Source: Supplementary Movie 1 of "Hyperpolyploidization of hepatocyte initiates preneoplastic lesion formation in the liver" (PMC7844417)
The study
The authors inject young mice with the liver carcinogen diethylnitrosamine (DEN) or saline, and study hepatocyte division, nuclear size and DNA content in the liver and in primary culture.

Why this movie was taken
It is one of a set of example recordings used to classify how cultured hepatocytes behave when they divide. Primary hepatocytes were isolated from mice about 25 days old (injected at day 15) and seeded on collagen; recording began 24 h after seeding. The description does not say whether this cell came from a saline- or DEN-injected mouse. Label-free phase contrast, 20x/0.50 dry objective, single panel, 37 °C and 5% CO2; there is no fluorescent marker. One frame every 10 min; the printed clock (hours:minutes) runs from 00:00 to 07:20 over 45 frames. The cyan arrow marks the location of the nucleus. No scale bar is visible in the first and last frames.

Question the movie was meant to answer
What does the arrowed hepatocyte do during the recording, and how are its nuclei and cell boundaries arranged at the end?

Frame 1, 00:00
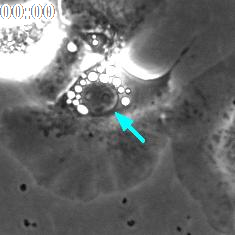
The arrowed hepatocyte is in interphase, spread on collagen with a single visible nucleus. The nuclear rim is smooth and continuous, so the envelope is intact, and the darker bodies inside are probably nucleoli, which normally disassemble when a cell enters mitosis. Bright, round, refractile inclusions, most likely lipid droplets, crowd around one side of the nucleus. Beyond the granular, organelle-rich cytoplasm, a thin fan-shaped lamella with faint radial ridges, apparently this cell's, suggests firm attachment to the collagen.

Hepatocytes are mostly quiescent in adult liver, but they still proliferate in young mice and can re-enter the cycle in culture. Around weaning, many are known to finish mitosis without cytokinesis, becoming binucleate. A later division in which both chromosome sets share one spindle can then produce mononucleate polyploid cells. DEN adds a stress: hepatocyte cytochrome P450s, chiefly CYP2E1, convert it into a DNA-alkylating agent, and the damage may disturb replication, segregation or cytokinesis.

The recording therefore tests whether this cell enters mitosis, how its chromosomes separate, and whether a membrane partitions the resulting nuclei. Without a DNA marker, its ploidy and cycle phase cannot be read here, and its treatment is unstated.

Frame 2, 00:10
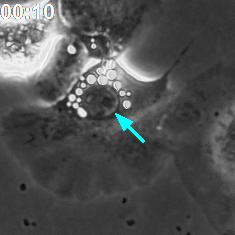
The arrowed hepatocyte remains in interphase, with no sign of mitotic entry in these ten minutes. Its nuclear rim is still continuous and its probable nucleoli persist. The dark body on one side of the nucleus looks somewhat broader and less crisp, but a small focus or exposure change could explain that, so it is not evidence of chromatin condensation.

The droplets keep nearly the same order and spacing around the nucleus, so the surrounding cytoplasm has not been visibly reorganised. The image is darker overall, which resolves individual droplets that were merged by glare; their apparent dimming is therefore not lipid loss.

The lamella also stays spread, with its outer edge almost unchanged. Cultured cells commonly loosen their adhesions and round up as they enter mitosis, and this cell shows no such retraction yet. It could be in G1, S or G2, or quiescent, since phase contrast cannot separate these states.

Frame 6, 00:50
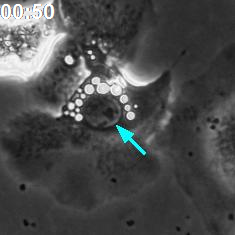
The arrowed hepatocyte is still in interphase, but it is sliding over the collagen together with its neighbours. Its nucleus and droplets travel toward the fan by a little over a quarter of a nuclear diameter, fairly steadily over the 40 minutes, while specks on the open substrate stay put. The large inclusion in the adjoining cell and the cells above move the same way by nearly the same amount, so much of this is shared movement of the cell patch, through contact traction or pushing, rather than nuclear repositioning inside this cell.

The fan edge advances slightly and becomes more lobed. Around 00:40 it reaches a speck that had been fixed on the substrate, and by 00:50 the speck has been carried inward by about half a nuclear diameter, probably by rearward actin flow acting through surface attachments.

The droplets repack against the nucleus, and an elongated inclusion becomes round; it could be relaxing or turning, so fusion cannot be claimed. A bright ridge sharpens along the cell's side, perhaps a ruffle or retracting margin, which makes my earlier assignment of the whole fan to this cell less certain. The nuclear rim is continuous, the dark body is crisp again, and there is no mitotic rounding.

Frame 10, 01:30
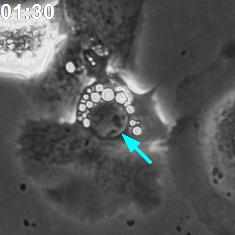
The arrowed hepatocyte is pulling in its sides while its nucleus keeps travelling toward the fan, covering roughly another quarter of a nuclear diameter in 40 minutes. The neighbour's large inclusion advances toward the fan nearly as far, so the patch is still moving together; only the nucleus's additional sideways drift is this cell's own. The pointed corner on one flank withdraws, leaving a concave bright edge; this settles the earlier ridge as a retracting margin. The opposite flank also draws in, becoming a smooth curve around the droplets. Adhesion release and actomyosin contraction probably drive this.

The fan's outer edge advances modestly after 01:00 as its lateral edge recedes. Front extension with side retraction fits polarised migration, if the fan belongs to this cell. The speck captured at the fan's edge crosses more than one nuclear diameter by 01:10 and then lingers near the nucleus, as cargo of rearward actin flow would, although ten-minute sampling makes its path uncertain.

Droplets crowd together without demonstrable fusion. Narrowing could precede mitotic rounding, but the nuclear rim and probable nucleoli, though softer in contrast, remain, so mitosis is not established.

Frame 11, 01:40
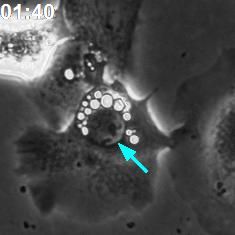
The arrowed hepatocyte's movement toward the fan accelerates. Allowing for a small shift of the whole field, shown by the substrate specks, the nucleus advances about one sixth of its diameter in ten minutes, over half of what it took 40 minutes to cover before. The droplets follow in almost unchanged order, so the nucleus and its surrounding cytoplasm move as a mechanically linked unit. The neighbour's large inclusion shifts the same way, only slightly less far, so the movement is still largely shared across the contacts between cells.

The flank facing away from the droplet-rich side narrows between two concave margins into a tapering process that still reaches the adjacent spread region. Such arcs typically form where contractile cortex pulls between remaining adhesions. The fan, meanwhile, extends on the opposite side and recedes here, suggesting that protrusion is turning, if the fan belongs to this cell.

The probable nucleolus is crisp and the visible nuclear rim remains, so the earlier softening was probably focus, and this is migration or reshaping rather than established mitotic entry.

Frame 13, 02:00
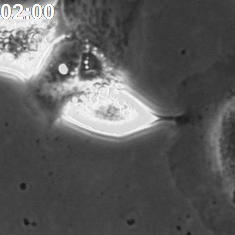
The arrowed hepatocyte loses its hold on the collagen and collapses into a thick, spindle-shaped body. At 01:50 its fan is still spread with a smoother outer edge, and its side is drawing in; by 02:00 the whole fan is gone. So rapid a retraction suggests that front adhesions failed together under actomyosin tension. A thin tether still joins the cell to the adjacent spread region, while its upper side stays against the neighbours.

This settles my earlier doubt: the fan belonged to this cell. Its movement toward the fan has reversed, and the neighbour's large inclusion also shifts back, consistent with elastic recoil after traction was released.

The bright halo reflects increased thickness and hides the nuclear rim, so envelope breakdown cannot be judged. At 01:50 the rim and probable nucleolus were still present. Mitotic rounding is possible, but the tethered, angular shape also fits a failed attachment during migration. No blebs suggest apoptosis.

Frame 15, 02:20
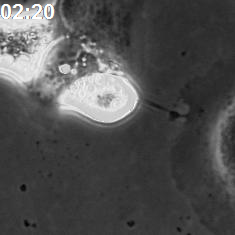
The arrowed hepatocyte keeps rounding, which makes mitotic entry more likely than a failed migratory attachment. Over 20 minutes the spindle-shaped body shortens into a thick teardrop and shifts toward its neighbours. In cells generally, mitotic rounding combines adhesion loss, cortical actomyosin tension and osmotic pressure. Here the cell is still pinned at a tapered end beside the neighbours. The concave margin leads to that pinned end rather than cutting across the middle beside the dark patch, so it reflects the remaining attachment and not a cleavage furrow.

The tether thins into a long strand as the body withdraws, while its far end stays anchored near the adjacent spread region, where a small rounded pad appears by 02:20. It is probably a retraction fibre, which in other cells can guide spindle orientation and later respreading.

Inside, the central dark patch becomes more compact and irregular, with no distinct nuclear rim. Condensed chromosomes in prometaphase would fit, but so would crowded cytoplasm or an obscured nucleus. No metaphase plate or chromosome separation is visible, so the mitotic stage remains unproven.

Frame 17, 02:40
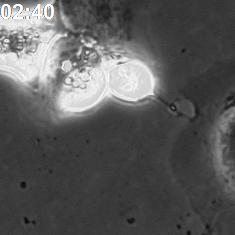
The arrowed hepatocyte is dividing: a cleavage furrow splits it into two rounded lobes within 20 minutes, which settles the earlier doubt about mitosis. At 02:30 the furrow cuts deeply from the free side, at the bulging margin beside the former dark patch, and dark material now lies on both sides of it. This fits anaphase chromosome separation, though no plate or distinct chromosome sets were resolved.

By 02:40 a continuous bright boundary separates the lobes. A contractile actomyosin ring, positioned by spindle signals through RhoA, probably drives this. Ingression looks one-sided, as in other epithelial cells held by neighbours, but glare hides the opposite margin.

The division axis stays within about 15° of the line that the tether held at 02:00, but the tether itself has swung as the body shifted and now lies 30-45° off that axis. In other cells the pattern of edge retraction during rounding predicts the spindle axis (PMC4910015), so earlier adhesion may have oriented this division; the tether's present pull is a weaker candidate. The tether stays on the outer lobe, and the pad at its far end grows, perhaps by local respreading. Distinct droplets are visible mainly in the inner lobe, so they may be unequally inherited, or focus may differ.

Abscission is not shown; the furrow could still regress, and nuclei are not yet countable.

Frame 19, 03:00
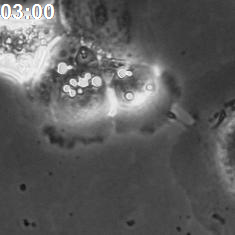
The two daughters are leaving mitotic rounding and spreading back onto the collagen while a boundary persists between them. Within ten minutes both push a dark-edged lamella from their free sides. By 03:00 the inner daughter's front has advanced about another third of the mother's nuclear diameter, while the outer daughter's lower front hardly advances and it extends sideways instead. Both cell bodies flatten, losing much of their halo. Falling CDK1 activity typically permits such readhesion, with Rac-driven actin assembly probably extending the margins. The outer daughter's lamella reaches the old tether and its pad, which fits respreading along the retained attachment.

At 02:50 glare blurs the division plane and the notch looks shallower, but by 03:00 a bright wedge separates the bodies and a thin line continues through the lamella. This argues against furrow regression, although abscission cannot be resolved.

Flattening exposes several droplets in the outer daughter too, so the earlier impression of strongly unequal inheritance was at least partly optical; the inner one still shows more. Neither daughter yet shows a clear nuclear rim, so nuclei remain uncountable.

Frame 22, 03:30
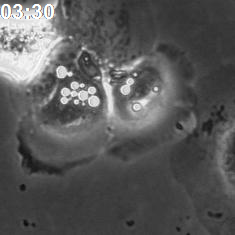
The two daughters are rebuilding an interphase footing on the collagen, spreading mainly away from their shared boundary. The inner daughter's dark-edged lamella advances steadily outward and sideways. The outer daughter broadens along its free flank, and the pad at the old tether becomes a rounded lobe of its lamella, supporting respreading along retained adhesions. The dark margins are probably actin-rich ruffles, driven by Rac and Arp2/3.

The boundary sharpens rather than regresses: a narrow bright cleft now reaches up toward the neighbours, and a beaded line continues through the lamella. This strengthens the case for cytokinesis. A small dark body on that line from 03:20 could be a midbody, but also debris or a membrane fold, so abscission remains unproven.

As the inner daughter flattens, its crowded droplets spread apart and more become distinct, without demonstrable fusion. Each daughter has a dark zone that may hold a reforming nucleus, but without clear rims nuclear number remains unresolved.

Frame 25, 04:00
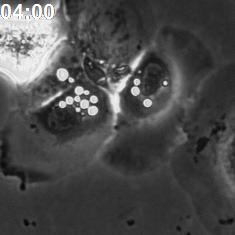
Each daughter has now rebuilt an interphase nucleus. A smooth oval rim emerges in the outer daughter by 03:50 and is clear by 04:00, when a fainter one can be made out in the inner daughter beside its droplets. Envelopes are known to reseal within minutes of anaphase, so this delay probably reflects nuclear import swelling the nuclei and the cells thinning enough to reveal them. The dark patches inside may be reforming nucleoli.

With one visible nucleus on each side of the cleft, the evidence favours completed cytokinesis over a binucleate outcome, although ploidy remains unknown. Both nuclei lie away from the division plane. The dark body stays at the base of the cleft, strengthening the midbody reading without proving abscission.

The daughters also flatten and extend their lamellae, while the outer one's tether pad shrinks to a small fold. Sharper bright clefts now part both daughters from the neighbours, forming a Y with the division cleft, probably as junctions and cortical tension are remodelled.

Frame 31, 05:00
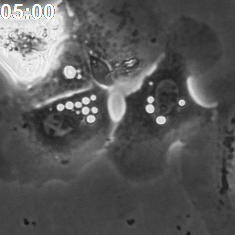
The two daughters are settling into interphase as separate neighbours while an oval compartment opens between them. The upper division cleft widens from 04:40, and by 05:00 it is a smooth, bright lens flanked by both daughters, with its top at the corner where they meet the neighbours. It may be trapped fluid or a nascent bile canaliculus: hepatic cells can build a new apical domain with their sister at the site of cytokinesis (PMC3866089, in HepG2). Without apical markers, a passive gap or a bulging membrane remains possible, and its position at a multicellular corner makes a gap plausible.

The outer daughter's nucleus and droplets move away from the boundary by over half a nuclear width, and at least as far along it, while the inner nucleus barely shifts. Each nucleus now shows a clearer rim and discrete dark bodies, probably nucleoli, strengthening the two-mononucleate-daughters reading.

The midbody candidate drifts along the boundary toward its free end but varies in contrast, so its identity and abscission stay open. The inner daughter's dark ruffle fades, yet a substrate speck that its lamella reached at 04:00 is swept inward by 04:40, so rearward actin flow probably continues beneath the calmer edge. A bright crescent grows along the outer daughter's far flank, perhaps a folded margin or contact gap.

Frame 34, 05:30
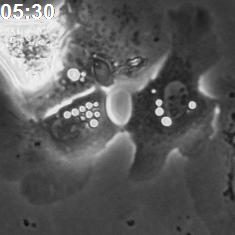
The daughters' margins are pulling apart along their division boundary, leaving only a narrow dark connection. The cell-free notch between their lamellae climbs toward the oval compartment, fastest after 05:10, so the contact line shortens from below. The dark body sits at this pinch at 05:20, strengthening the midbody interpretation, although a remaining adhesion is possible and abscission is not shown.

The compartment widens by about 40% and stays smooth-edged. Fluid pressure in a dilated lumen could do this, but its nearly nuclear size and the contact loss make a traction-opened gap at least as plausible as a bile canaliculus.

The outer daughter's nucleus, with several distinct nucleolus-like bodies, keeps travelling outward, but the inner daughter draws in its far flank and its nucleus follows by nearly as much. The two nuclei therefore stay about equally far apart, and the gap opens through retreat of the facing margins rather than separation of the nuclei. The inner daughter's shift crowds its droplets without fusion and widens the cleft with its neighbour. A rounded dark lobe appears beyond its body at 05:20, probably fresh actin-driven protrusion. Its nuclear rim is fainter, but both nuclei remain separate.

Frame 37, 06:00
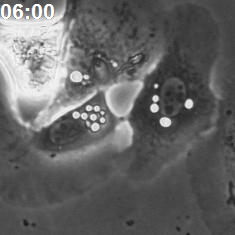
The daughters are spreading again around a narrow bridge that still links them. A small dark body sits in this bridge throughout, strengthening the midbody reading. Many other cultured cells keep such bridges for hours after furrowing, but a remaining adhesion is possible and abscission is unproven.

The inner daughter's lamella broadens progressively and sweeps beneath the open notch toward its sister. By 06:00 the lamellae appear to meet, probably through Rac- and Arp2/3-driven actin growth, turning the notch into a small pocket below the bridge. The outer daughter fills its own marginal notch and spreads past the upper neighbour, while its nucleus nearly stops moving away.

The upper compartment turns triangular, wedging between the outer daughter and this neighbour without much change in area. Such reshaping favours a three-cell gap under tension over an inflating bile canaliculus.

The inner daughter's droplets pack toward the division side without demonstrable fusion, and its nuclear rim is somewhat clearer. Each daughter still shows one visible nucleus.

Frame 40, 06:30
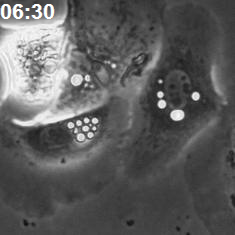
The daughters lose their last visible bridge, then close the gap between them by lamellar spreading. By 06:10 the upper compartment and lower pocket have merged into one continuous gap, and a dark body like the one in the bridge sits at the outer daughter's margin. If it is the midbody, the outer daughter retained it, as one-sided abscission often leaves it. Traction could instead have torn a thin connection, and ten-minute sampling cannot tell these apart. Both nuclei and their droplets now move apart, reversing the approach of the preceding half hour and adding about half a nuclear length to their spacing by 06:30. Because this reversal coincides with loss of the bridge, it suggests that the bridge had been under tension, though renewed traction at the outer margins would look the same.

A thin sheet, apparently the inner daughter's, then fills the gap from below, reaching about halfway by 06:20; by 06:30 the upper part has closed too, perhaps with the neighbour's help. This probably reflects actin-driven protrusion, and such ready opening and filling argues against a sealed bile canaliculus. A beaded line remains where the sheet meets the outer daughter, suggesting renewed contact or overlap between separate cells rather than fusion. The outer nucleus stays clear and the inner one faint, one per daughter.

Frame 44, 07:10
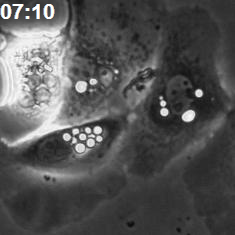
The two daughters are settling as separate, mobile interphase cells, each with one visible nucleus. The inner daughter contracts its body into a tapered spindle as the upper neighbour's margin presses toward it. Its droplets and the neighbour's large inclusion drift the same way, suggesting mechanical coupling or pushing.

The inner daughter's lamella keeps spreading and reaches a pair of dark particles ahead of it; after 06:50 these are carried quickly back toward the cell body. This probably reflects rearward actin flow, with the particles attached to the membrane.

The beaded contact gives way to a bright band between the two bodies, from about 07:00, while their lamellae still meet below. It may be a thinner zone or loosened contact, but the daughters do not merge. No obvious intercellular bridge returns, which favours completed abscission without proving it.

In the outer daughter, droplets shift partway around the nucleus while its nucleolus-like bodies largely keep their arrangement, so cytoplasmic transport or flow is likelier than nuclear rotation.

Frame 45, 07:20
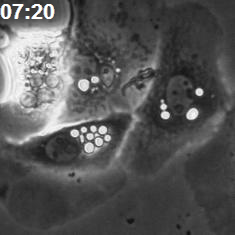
The two daughters end the recording in interphase, as side-by-side cells with one visible nucleus each. The inner daughter's nucleus now shows a smooth oval rim with darker, nucleolus-like bodies. Focus may have helped, but this strengthens the one-nucleus count on the side where it was weakest.

The inner daughter also shifts its nucleus and droplets toward its sister by about a quarter of a nuclear diameter in ten minutes, droplet order almost unchanged, while the outer nucleus barely moves. The paired particles travel the same way along its margin, farther than the nucleus, so lateral membrane or cortical flow now seems likelier than the purely rearward flow I proposed.

The broad bright band between the bodies narrows into a sharp line meeting the upper neighbour at a three-cell corner. This favours re-formed contact over continued loosening, though junctions cannot be identified. Overall, the arrowed cell apparently completed cytokinesis into two mononucleate daughters; abscission, ploidy and treatment remain unproven here.

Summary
Hepatocytes divide by loosening adhesion, rounding up, separating chromosomes on a spindle and partitioning cytoplasm with an actomyosin ring; omitting that last step leaves a binucleate cell. The arrowed hepatocyte began as a spread, mononucleate interphase cell with perinuclear inclusions, probably lipid droplets. From 00:10 to 01:40 its nucleus and droplets moved toward its lamella, largely together with the neighbouring cells, while its flanks drew in. Between 01:50 and 02:00 the lamella collapsed, leaving a tether, and the cell rounded by 02:20. A furrow appeared at 02:30, within 40 minutes of the last intact nuclear rim at 01:50, and two lobes were separate by 02:40; anaphase is inferred, because chromosomes were not resolved. The daughters respread from 02:50, and one nucleus became visible in each by about 04:00. A gap opened along their boundary from 04:40, leaving a narrow bridge that was gone by 06:10; lamellae closed the gap by 06:30. At 07:20 the daughters lie side by side, with probable nucleoli in both nuclei.

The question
The arrowed hepatocyte enters mitosis and divides once, apparently completing cytokinesis into two mononucleate daughters. Frames 02:30–02:40 show the furrow, 04:00 the first view of both nuclei, and 05:30 and 07:20 one nucleus on each side of a boundary. At the end a sharp line separates the daughters and meets the upper neighbour at a three-cell corner. The furrow never regresses, and no binucleate cell forms. The movie answers the question clearly for overall behaviour and nuclear arrangement. It answers only partly for abscission: the bridge disappears by 06:10 and the daughters are briefly parted by a continuous gap, but membrane severing is unresolved. Ploidy, segregation accuracy and treatment cannot be read.

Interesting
1. The inner daughter holds about twice as many visible droplets as its sister at 05:30 and 07:20. The mother's droplets lay mostly on one side of the nucleus, so spindle orientation may have partitioned them unevenly. I am fairly sure of the count difference, but not of regulation or lipid identity. BODIPY imaging through many divisions would test both.

2. The division axis lay within about 15° of the line of the tether left at 02:00, but by furrowing the tether had swung to 30–45° from that axis; the outer daughter later respread along it. Adhesion pattern at rounding may orient the spindle, as edge retraction does in other cells (PMC4910015), but direct pull from this tether is not well supported. Confidence is low from one cell. Micropatterned collagen or laser cutting of tethers, with labelled tubulin, would test this.

3. A smooth compartment opened at the division site from 04:40, at the corner with the neighbours, became triangular and was filled by 06:30. It could be an aborted bile canaliculus, but a traction-opened gap seems likelier. The daughters' nuclei drew closer while the bridge persisted and moved apart once it was lost, so the bridge may have been under tension. Live labels for apical membrane and ZO-1, a fluorescent bile-acid analogue and myosin inhibition could distinguish these.

